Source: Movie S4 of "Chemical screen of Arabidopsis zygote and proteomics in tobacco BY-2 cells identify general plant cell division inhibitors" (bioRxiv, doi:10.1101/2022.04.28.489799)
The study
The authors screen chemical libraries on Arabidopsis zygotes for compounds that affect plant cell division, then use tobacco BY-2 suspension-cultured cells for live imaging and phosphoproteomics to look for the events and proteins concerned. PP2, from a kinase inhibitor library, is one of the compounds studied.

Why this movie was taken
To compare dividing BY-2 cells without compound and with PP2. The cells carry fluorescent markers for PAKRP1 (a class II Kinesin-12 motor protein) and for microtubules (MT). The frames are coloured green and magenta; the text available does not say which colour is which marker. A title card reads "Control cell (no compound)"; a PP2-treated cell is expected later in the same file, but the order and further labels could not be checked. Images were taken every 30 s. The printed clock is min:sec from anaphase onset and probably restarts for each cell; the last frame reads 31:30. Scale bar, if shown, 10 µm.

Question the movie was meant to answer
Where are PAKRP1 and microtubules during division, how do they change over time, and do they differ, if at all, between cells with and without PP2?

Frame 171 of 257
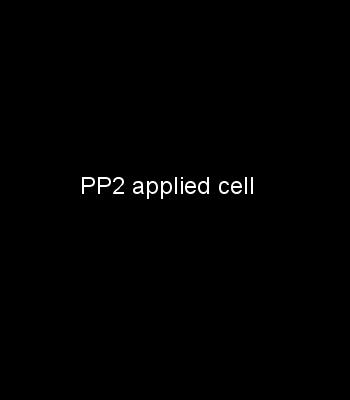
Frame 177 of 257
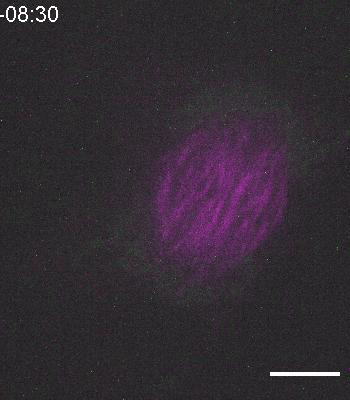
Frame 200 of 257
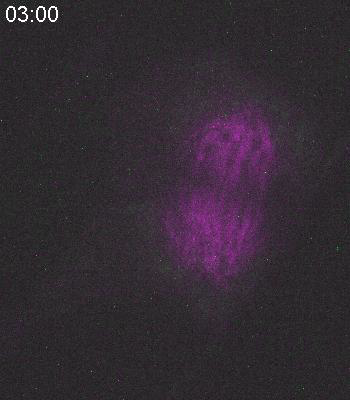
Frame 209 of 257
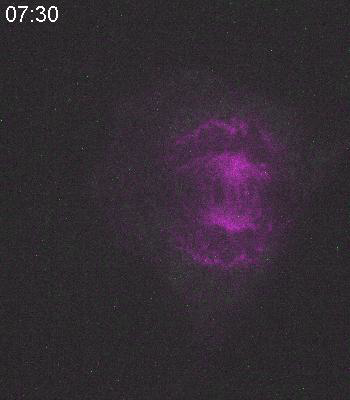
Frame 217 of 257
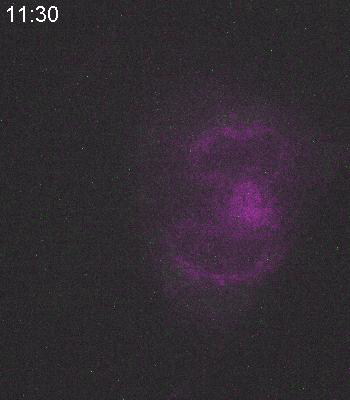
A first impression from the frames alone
The PP2 interzone thins before the time at which the control recruits PAKRP1. Seen: at 2:00 after anaphase onset long bundles cross the equator. By 3:00 two dense masses flank a dim, pinched zone, and only a few bundles bridge it afterwards. The control keeps long bundles across its equator until about 4 min and shows PAKRP1 only from about 4:30 to 5:00. Inference: the first visible PP2 difference comes before motor recruitment would be expected, so loss of PAKRP1 from the midzone may not be the primary defect. An earlier step, such as crosslinking or stabilisation of interzonal microtubules, could be affected. Midzone recruitment below detection cannot be excluded, and each condition has one cell.

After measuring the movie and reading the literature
Drug-treated spindle centre empties before motor arrival
In 1 of 2 tobacco cells filmed with the drug PP2, microtubules in the middle of the separating spindle fall to about half within three minutes of anaphase onset, about one and a half to two and a half minutes before untreated cells visibly gather the motor there; the second treated cell does not show this clearly, and the cause is untested.

Untested here, and needed for any mechanism: z-stacks, a crosslinker marker, a chromosome marker, Kinesin-12-null cells and more cells. The only replication test available was inconclusive.

In plant cells, bundles left between separating chromosomes become the template for the phragmoplast. The authors propose that PP2 blocks phragmoplast formation through class II Kinesin-12. The first reader noticed that the PP2 interzone empties before the control gathers PAKRP1.

In that cell the observation holds. Equatorial microtubule signal is 0.90 of the half-spindle peaks up to 1:00, then 0.63 at 2:30 and 0.50 at 3:00, and stays near half until 7:00. The waist narrows from 12.6 to 5.9 µm between 2:00 and 3:00. Strip signal rises, so bleaching is not the cause. Motor bands emerge at 4:30-5:00 in 2 of 2 BY-2 controls; neither PP2 cell gains a sustained band, though stray values in S4 PP2 leave weak recruitment possible. Aligning on elongation keeps the order, but the lead is 1.9-2.9 min by one length measure and only 0.3-1.3 by another.

Several results speak against a broad claim. A clear gap is seen in 1 of 2 PP2 BY-2 cells; in the other, one half fades, probably by tilt or focus. The one PP2 moss cell shortens without such a gap. The S4 control also thins, to 0.72, and the S5 control to 0.84, so the difference is of depth and duration. PP2 spindles are longer from metaphase. No z-stack is stated, and frame 200 is blurred, although later frames are sharp and still pinched.

The paper has already put the gap in print: Fig 3 arrows it at 05:00 in control and 02:30 in PP2, and the text says it was detected without motor accumulation. It does not remark on the earlier time. The published version concedes other targets, because phospho-mimic PAKRP1 did not rescue. What is left as new is the measured depth and timing in one cell.

An upstream defect is plausible, since MAP65-3 reaches the overlap before PAKRP1 and its loss abolishes PAKRP1 midzone association. But variation around a normal gap explains much of the same picture, and bridging bundles plus a late central mass argue against total loss of crosslinking. I put a real early PP2 effect at about 35%, and an origin upstream of Kinesin-12 at about 22%.

Deciding test: z-stacks of many control and PP2 cells with microtubule, histone and MAP65 markers, against cells lacking both class II motors.

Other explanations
1. Normal anaphase gap exaggerated by cell-to-cell variation: about 38%. For: authors mark a "central gap" in both conditions; controls dip to 0.72 and 0.84; PP2 spindles are longer from metaphase (18.9 v 14.4 µm in S4; 19.6 v 16.6 in S5). Against: minimum 0.47, below half-level for over 4 min.
2. Plane or tilt effect: about 17%. For: no z-stack or projection stated for S4/S5, abrupt change and blur at frame 200, S5 PP2 plainly one-sided. Against: both halves and bridging bundles in focus in frames 201-203.
3. Kinesin-12 is the primary target and acts below detection before 4:30: about 10%. For: early control band is at noise; PMC6747500 says PAKRPs emerge in late anaphase. Against: no direct evidence of early motor.
4. Misassigned anaphase onset as the whole cause: under 5%; order holds by both length measures, although one shortens the lead to 0.3-1.3 min.

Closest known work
Nearest: PMC9971157 (opened by keyword passages), published version of the source: same cells, gap noted as present; concedes other PP2 targets because PAKRP1(Asp) does not rescue. Left as new: only the measured depth, duration and lead of the gap over motor recruitment, in one cell.
PMC6747500 (opened by keyword passages): review; MAP65-3 before PAKRPs, PAKRP1 midzone lost in MAP65-3 mutants, wider midzones in ple-2. Same logic, but genetic and without PP2.
PMC11074315 (opened by keyword passages): reduced alpha-Aurora gives earlier, wider MAP65-3 binding; kinase control of a midzone crosslinker, but no early gap reported in the passages read.
PMC9643714, PMC6421500, PMC13323771: search entries only. Murata 2013 was searched for by title and not returned; Lee 2007 not opened.

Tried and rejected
Bleaching: rejected, strip signal rises while the equator dims. Duplicate frames: none. Clock misalignment: order kept, but lead ranges from about 0.3 to 2.9 min depending on length measure. Untilted green-band scan repeated with ±25° tilt: same conclusion. Per-frame axis angles became unstable late, so a fixed axis from 0-3 min was used. Repetition in S5 rejected: the averaged ratio falls through one-sided fading. Absence of thinning in controls rejected: S4 control dips to 0.72. Complete loss of crosslinking rejected: bundles bridge and a central mass re-forms.

